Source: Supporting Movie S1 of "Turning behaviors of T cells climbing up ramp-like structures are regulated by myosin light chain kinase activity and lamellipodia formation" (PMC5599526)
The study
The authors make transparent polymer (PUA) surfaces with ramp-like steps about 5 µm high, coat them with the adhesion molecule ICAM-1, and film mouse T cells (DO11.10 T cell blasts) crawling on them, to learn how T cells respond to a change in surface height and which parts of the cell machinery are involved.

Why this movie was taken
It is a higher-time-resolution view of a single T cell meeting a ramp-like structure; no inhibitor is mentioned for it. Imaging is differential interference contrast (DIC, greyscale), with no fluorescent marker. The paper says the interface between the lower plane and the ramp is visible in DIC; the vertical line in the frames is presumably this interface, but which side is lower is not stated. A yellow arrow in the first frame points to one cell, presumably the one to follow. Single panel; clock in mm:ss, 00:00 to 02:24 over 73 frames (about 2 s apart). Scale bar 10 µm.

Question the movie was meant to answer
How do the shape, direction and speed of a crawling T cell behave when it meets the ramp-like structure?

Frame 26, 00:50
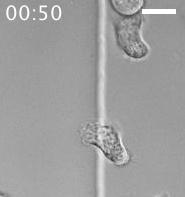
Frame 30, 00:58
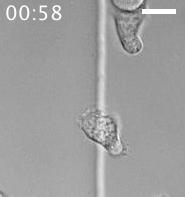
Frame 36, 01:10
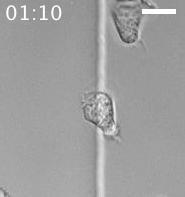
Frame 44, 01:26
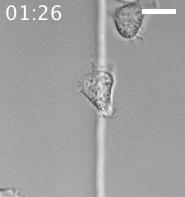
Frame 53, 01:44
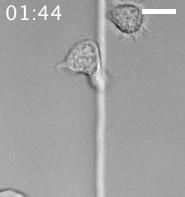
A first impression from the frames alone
The cell crawls along the interface for tens of micrometres before committing to cross it. Seen: after an almost straight approach, the cell puts a lobe about 6 µm past the line, then travels along the line with its body on both sides for some 50 s at roughly approach speed (20-30 µm/min). Crosswise progress almost stops. The motor is therefore not stalled; mainly direction changes. Inference: front-driven motility may be guided by the line of slope change (a contact-guidance-like response), with protrusions on the two planes balancing each other. Caveat: a weaker drift in the same direction existed before contact, and this is one cell.

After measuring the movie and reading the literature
One T cell follows ramp foot, then climbs
One crawling T cell that met the foot of a tiny ramp nearly head-on turned and ran along it for about 40 seconds, half on and half off the ramp, then turned again and climbed, a sequence the authors already describe from this same cell.

The decisive test, many cells at ramps against flat imaginary lines, cannot be run on these single-cell movies, so the cause stays inferred. The behaviour itself is real in the one marked cell. It approaches the ramp foot almost head-on at about 29 µm/min and slows to about half that at contact while its heading swings round. Between frames 30 and 46 it then covers 14.6 µm along the interface and 0.8 µm across it, at 27 µm/min. Its centroid stays within 1 µm of the line for about 40 s, with about 6 µm of cell on each side, before it leaves at 66-76° to the line. The line does not move and no frames repeat.

Some wording needs trimming. The turn begins around contact, not at frame 26, and the strict run is about 16 µm, or 23 µm over the whole stated window. The motor is not stalled during the run, but the cell does slow at contact.

The count is against a general claim. By the same measure, the other three ramp cells keep their centroid within 1 µm of the line for only 2, 6 and 2 s. In a looser form, 2 of those 3 run parallel beside the line: an untreated cell (S2) and an MLCK-inhibited one (S4). The Arp2/3-inhibited cell (S3) crosses obliquely. Single chosen cells show no drug effect.

A virtual-line test also weakens the idea of a special hold. If any orientation is allowed, this cell keeps to an off-edge line for 22.3 µm after its exit turn, and S2 does so for 15.0 µm. Straight running after a turn is ordinary persistence; only the coincidence with the edge is distinctive. The authors' own control does show that ramps alter direction in the population, but mainly towards perpendicular. Guidance by the concave foot is plausible, since T cells are reported to follow valleys. Balanced protrusions and difficulty lifting the cell body are both untested in DIC.

The source paper already states the sequence from this very cell: T cells 'first turned to the direction parallel to the interfaces', then extended perpendicular to them. Figure 4A draws the along-line arrow and then jumps 72 s. Figure 6, now opened, shows only climbing probabilities.

One mismatch remains. Figure 4B gives mean speeds near 7 falling to 5 µm/min; this cell and S2 move at about 27-30 µm/min by their own clocks, and another group reports about 22 µm/min for T cells on ICAM-1. The cause is unknown.

What is left as new is one cell's duration, distance and body position: a small addition to a described behaviour.

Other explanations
1. Spontaneous turn followed by ordinary straight persistence, with the edge incidental: about 25%. For: virtual-line holds of 15-22 µm occur off the edge, and 0 of 3 other ramp cells kept its centroid on the line. Against: position and direction both coincide with the edge; S2 and S4 cells also ran parallel beside theirs.
2. Continuation of the prior drift: about 5%. Against: along-line speed rose from 8.7 to 27 µm/min while crosswise speed fell from 28 to about 1.5.
3. Mechanical difficulty raising the nucleus or rear onto the ramp, deflecting the motor sideways: about 35%, a form of edge effect overlapping with guidance. For: slowing at contact, thin lobe first. Against: no nuclear marker; untested.
4. One-sided myosin contraction steering the cell along the line: about 15%. The paper ties ramp-side myosin to the later turn; one ML7 cell also ran alongside. Untested in S1, which has no marker.
5. Drift, focus or segmentation artefact: under 3%.

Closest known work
Nearest: PMC5599526 (source, opened): the same cell, same parallel-then-perpendicular sequence; left as new are only the numbers for one cell (about 40 s centroid on the line, 16 µm, 27 µm/min). PMC12137650 (opened passages): models T cells on sinusoidal surfaces and summarises Song et al. that T cells stay in and migrate along concave valleys; same guidance along a concave axis, but periodic waves and no crossing of a single foot; Song et al. itself not opened. PMC3305346 (opened passages): many Dictyostelium migrate along a cliff edge; convex edge, chemoattractant, other organism. PMC10557721 (opened passages): untreated human T cells do not align to 1 µm flat ICAM-1 lanes and move about 22 µm/min; flat chemical cue, useful for speed. PMC3771970 (search abstract only): T cells on nanoscale zigzags.

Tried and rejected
Stage drift and repeated frames excluded. Threshold bias at the line: three segmentations agree. The first fluorescence tracker cut masks at the drawn line, so it was redone; S4 remains noisy (88 of 104 frames tracked) and is supported by eye. Virtual-line test: the S1 and S2 cells hold off-edge virtual lines for 22.3 and 15.0 µm, S4 10.2 (noisy), S3 3.6, flat S5 3.5. Searching all orientations makes it permissive, and S5 covers only 16.9 µm in total, so it is no flat null. The neighbour track gave only 4.6 µm and no usable crossing. Literature searches for a single-step along-edge run in T cells found only the source and neighbouring cases.

